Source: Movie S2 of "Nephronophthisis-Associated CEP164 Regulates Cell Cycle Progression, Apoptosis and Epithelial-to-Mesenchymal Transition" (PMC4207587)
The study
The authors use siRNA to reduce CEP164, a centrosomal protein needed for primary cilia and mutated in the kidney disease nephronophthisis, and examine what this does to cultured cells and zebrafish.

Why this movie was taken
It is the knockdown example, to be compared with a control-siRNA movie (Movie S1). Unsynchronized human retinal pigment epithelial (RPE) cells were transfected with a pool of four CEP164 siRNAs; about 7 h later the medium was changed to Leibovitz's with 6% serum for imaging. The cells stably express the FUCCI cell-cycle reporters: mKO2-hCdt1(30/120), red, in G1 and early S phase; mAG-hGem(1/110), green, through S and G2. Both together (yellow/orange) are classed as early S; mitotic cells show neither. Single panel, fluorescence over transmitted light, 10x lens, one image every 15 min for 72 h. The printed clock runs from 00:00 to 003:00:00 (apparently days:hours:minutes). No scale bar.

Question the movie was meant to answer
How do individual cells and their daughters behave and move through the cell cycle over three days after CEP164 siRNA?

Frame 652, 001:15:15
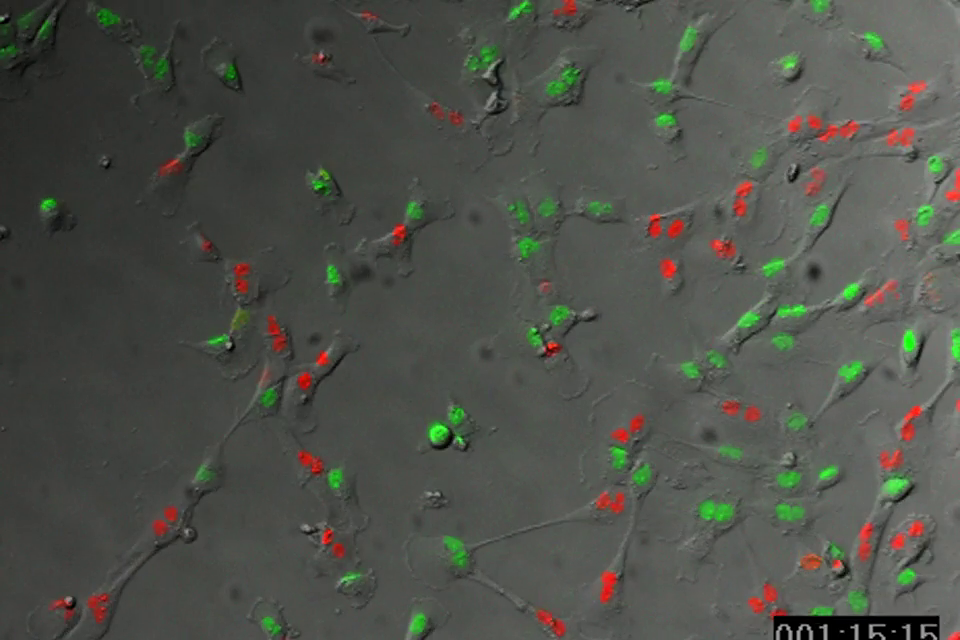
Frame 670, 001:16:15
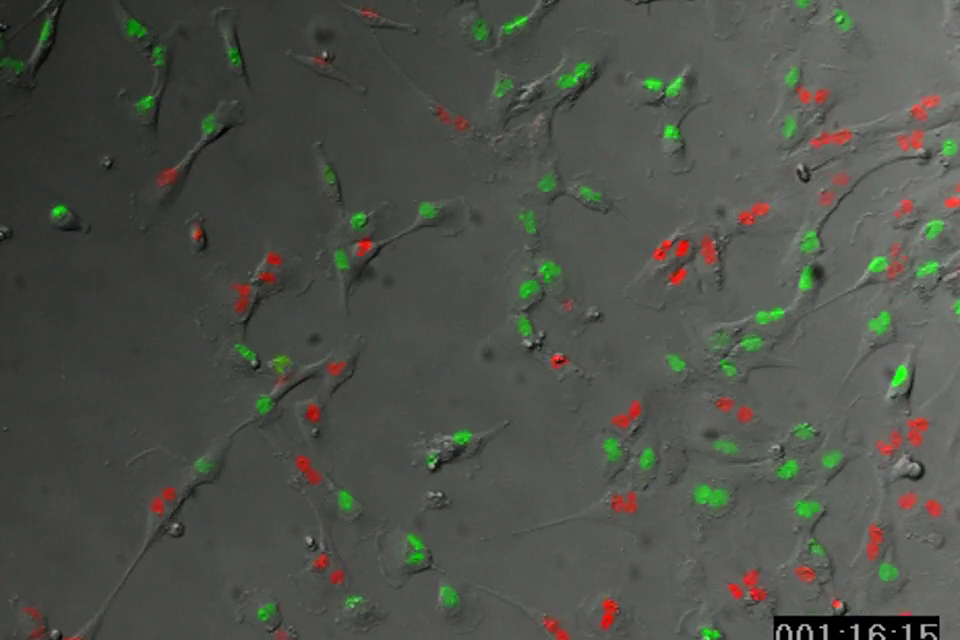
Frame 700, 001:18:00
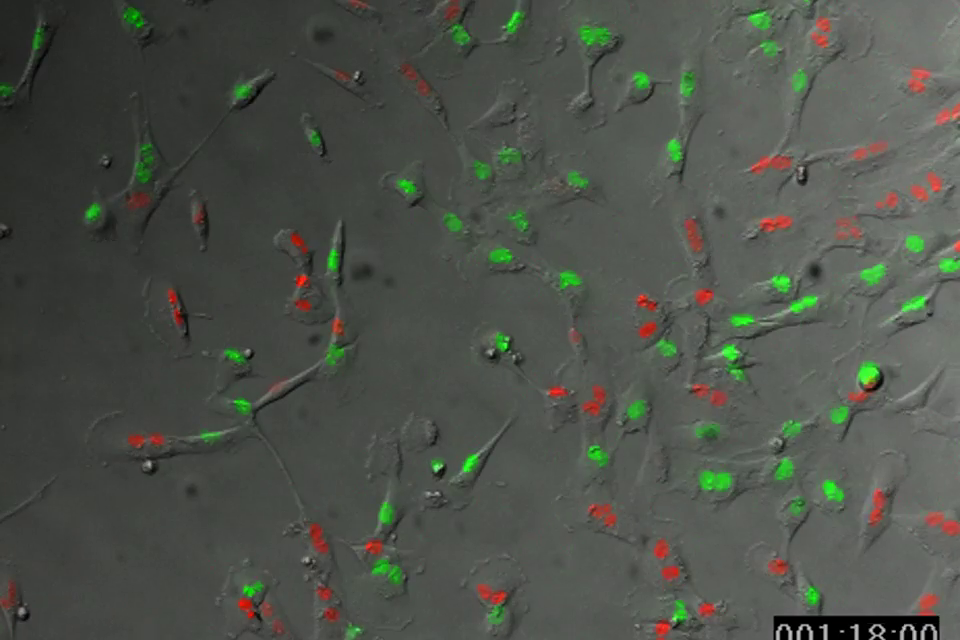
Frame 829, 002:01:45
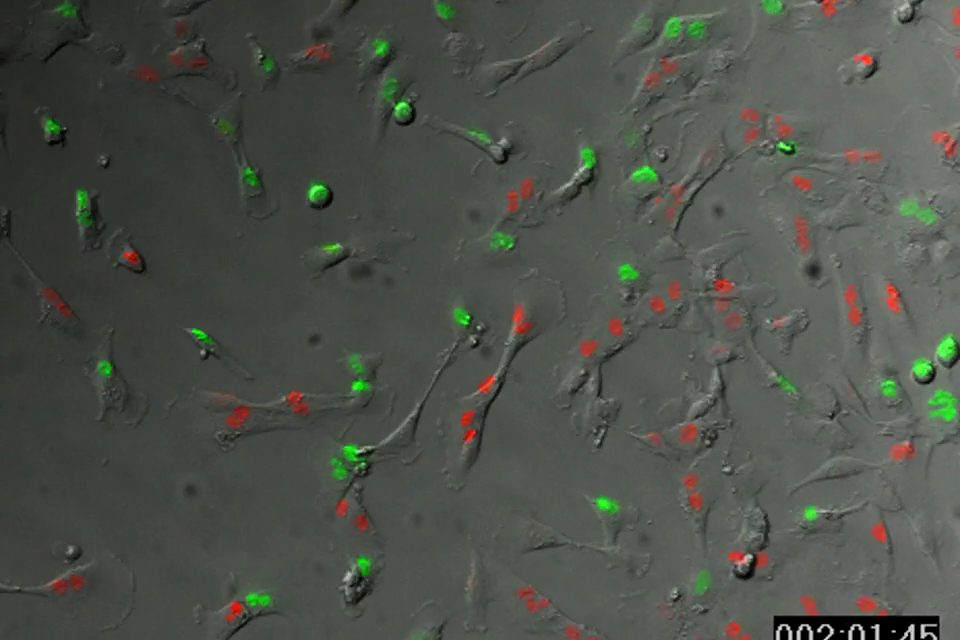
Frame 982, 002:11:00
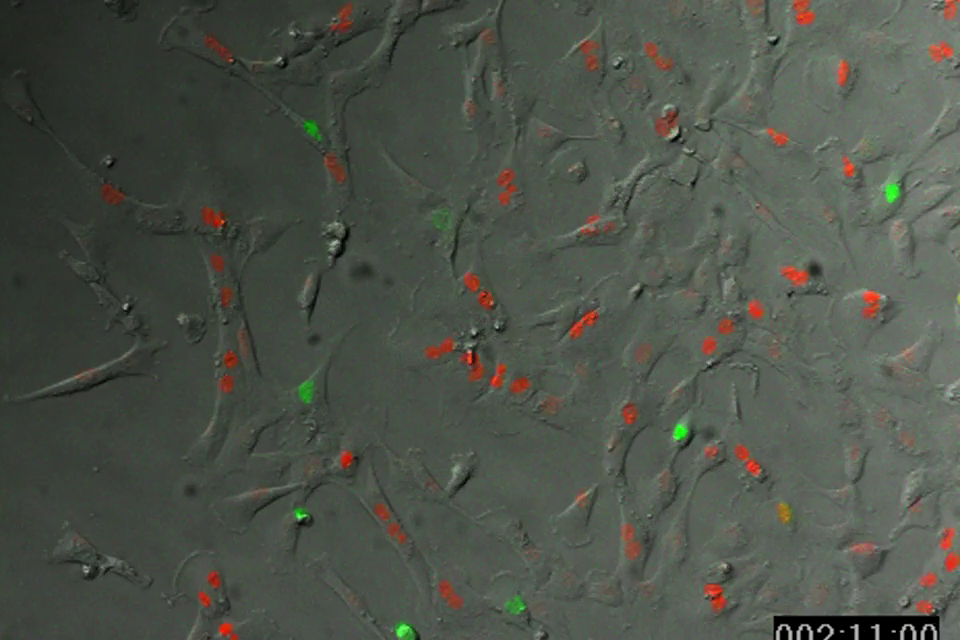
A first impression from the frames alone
Some cells may lose geminin slowly while flat, without rounding or dividing. In divisions I followed, geminin disappeared from a round cell within about one imaging interval. Here a likely single geminin-positive pair is bright at about 47 h, dimmer than its neighbours at 49-50 h and very faint at 51.5 h. It looks flat at each sampled time, and a nearby cell stays bright in geminin. A dim geminin patch in upper mid-field also fades between about 57.5 and 60 h. Slow loss in a flat interphase cell would fit early APC/C-Cdh1 activation in G2 (mitotic bypass), which is known after DNA damage through p53-p21. It would mean that the fall from more than fifty geminin-positive cells to about four is not all due to division. The link between sheets is my inference; defocus, thinning of the cell or an unsampled mitosis could also explain it.

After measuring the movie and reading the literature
Some knockdown cells leave G2 without dividing
In this one CEP164-siRNA movie, 12 cells, two of them with two nuclei, slowly lost their S/G2 marker over about one to five hours while staying flat, whereas about 38 clearly dividing cells rounded up and lost it within about 15-60 minutes.

What cannot be tested here comes first: the movie has no DNA, cyclin, p21 or p53 marker and no rescue, there is one field per condition, and the control also shows the behaviour. The claim is therefore about what 12 cells do, not why.

A cell that has copied its DNA normally keeps geminin until it divides. Most cells here do so: they round up still green, cleave, and lose the green within about one 15-min image. The first reader suspected that a few lose it differently. They do. The pair near x930,y215 is one flat cell with two nuclei; every image from frame 819 to 869 shows both dimming without rounding. The second candidate is two neighbouring flat cells fading at about 54-60 h. In all there are 12 unambiguous cells, two of them binucleate, against about 38 clear mitoses. Their fall from 80% to 20% took a median 2.1 h (0.75-5) against 0.25 h (0.25-1) in 30 mitoses (p=3e-7), while neighbours kept 0.85-1.14 of their brightness. Not everything fits: one flat cell took only 0.75 h, another had mitosis-like contrast, and late-peak brightness was lower in flat cells, although earlier brightness did not differ significantly.

The best explanation is mitotic bypass: the APC/C switches on in interphase and the cell leaves G2 undivided. RPE1 FUCCI cells show this contrast after DNA damage (about 30 min vs over 4 h), and similarly under cyclin E replication stress. The source reports more gammaH2AX and 53BP1 foci after knockdown, so damage is plausible, but loss of growth signalling can do the same.

Is CEP164 the cause? Viewing all 259 abrupt control ends gave about 220 mitoses against 8-11 flat losses, 4-5% against 24%. One identical automatic rule gives a smaller excess: 9 vs 48-67 in knockdown and 11 vs 275-282 in control, odds ratio 3.4-4.7, p=0.002-0.01. The sparser early control had none among about 38 mitoses, so low density alone is an unlikely cause. With one field each this stays suggestive. Most of the fall in green cells is still due to division.

The paper does not report or plot this. It defines mitosis as colourless and gives M 7-11 h, although rounded cells here are green and brief; bypassed cells could be scored as M, or as apoptotic through "lacking fluorescence". The phenomenon is known; only its occurrence after CEP164 siRNA appears unreported. Next: H2B and p21 reporters, individual siRNAs, rescue, matched density, and DNA content of flat colourless cells.

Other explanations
Unsampled mitosis: every 15-min image is present and 12 of 12 stay flat by eye; 30 of 30 measured mitoses drop within 1 h. 3%; 635 and 706 are the weakest cases.
Defocus, gain or bleaching: neighbours 0.85-1.14. 3% in knockdown; more of a concern in the control, where frame gain swings widely.
Cell thinning: may add to dimming, cannot easily take nuclei to zero. 2%.
Dying cells: cells stay spread; two followed longer did not visibly die. 3%.
Growth-signal or CDK4/6 loss in S/G2: known to make cells, RPE-1 included, leave without dividing. Not excluded; 30% as trigger. Crowding alone does not explain the difference: the confluent control has the lower rate and the knockdown field is sparser.
Tetraploid/binucleate state as trigger: only 2 of 12 are binucleate and their origin was not seen. 15% as contributor.
siRNA off-target or transfection stress: one pool in one movie; untestable here.

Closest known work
Nearest opened: PMC12316910, RPE1 FUCCI, geminin lost in about 30 min in mitosis but over 4 h after G2 DNA damage or Nutlin, p53/p21 dependent. Same: cell type, reporter type, kinetic contrast. Left as new: that it can be seen after CEP164 siRNA, in 12 cells, and that binucleate cells are among them.
PMC7619399 (opened): cyclin E stress, RPE1 and U2OS, slow geminin loss (half-time about 4 h), H2B marker proving no mitosis. Differs in trigger.
PMC10338338 (opened): mitogen or CDK4/6 loss makes post-restriction cells leave without dividing. Alternative trigger.
PMC5418196, PMC6156224 (abstracts only): G2 exit after damage.
PMC4803050 (abstract only): polyploidy in Fan1-defective kidney; no live imaging.
No paper on mitotic bypass after CEP164 loss was found in the searches.

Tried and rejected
Automatic slow/abrupt split alone: tracker breaks, and mitoses 669 and 721 were caught, so counted cases were inspected as strips.
Following cells back to red: reporter too faint, cells too crowded.
Origin of binucleate cells: not seen.
A first control rate from a 60-end sample, replaced by viewing all 259 ends.
Contrast-threshold classifier: the knockdown count depends on threshold (48-67 rounded for cut-offs 24-20; 32 at 26), so only the weaker, conservative odds ratios are used.
Tracks 311 and 770 dropped as ambiguous.

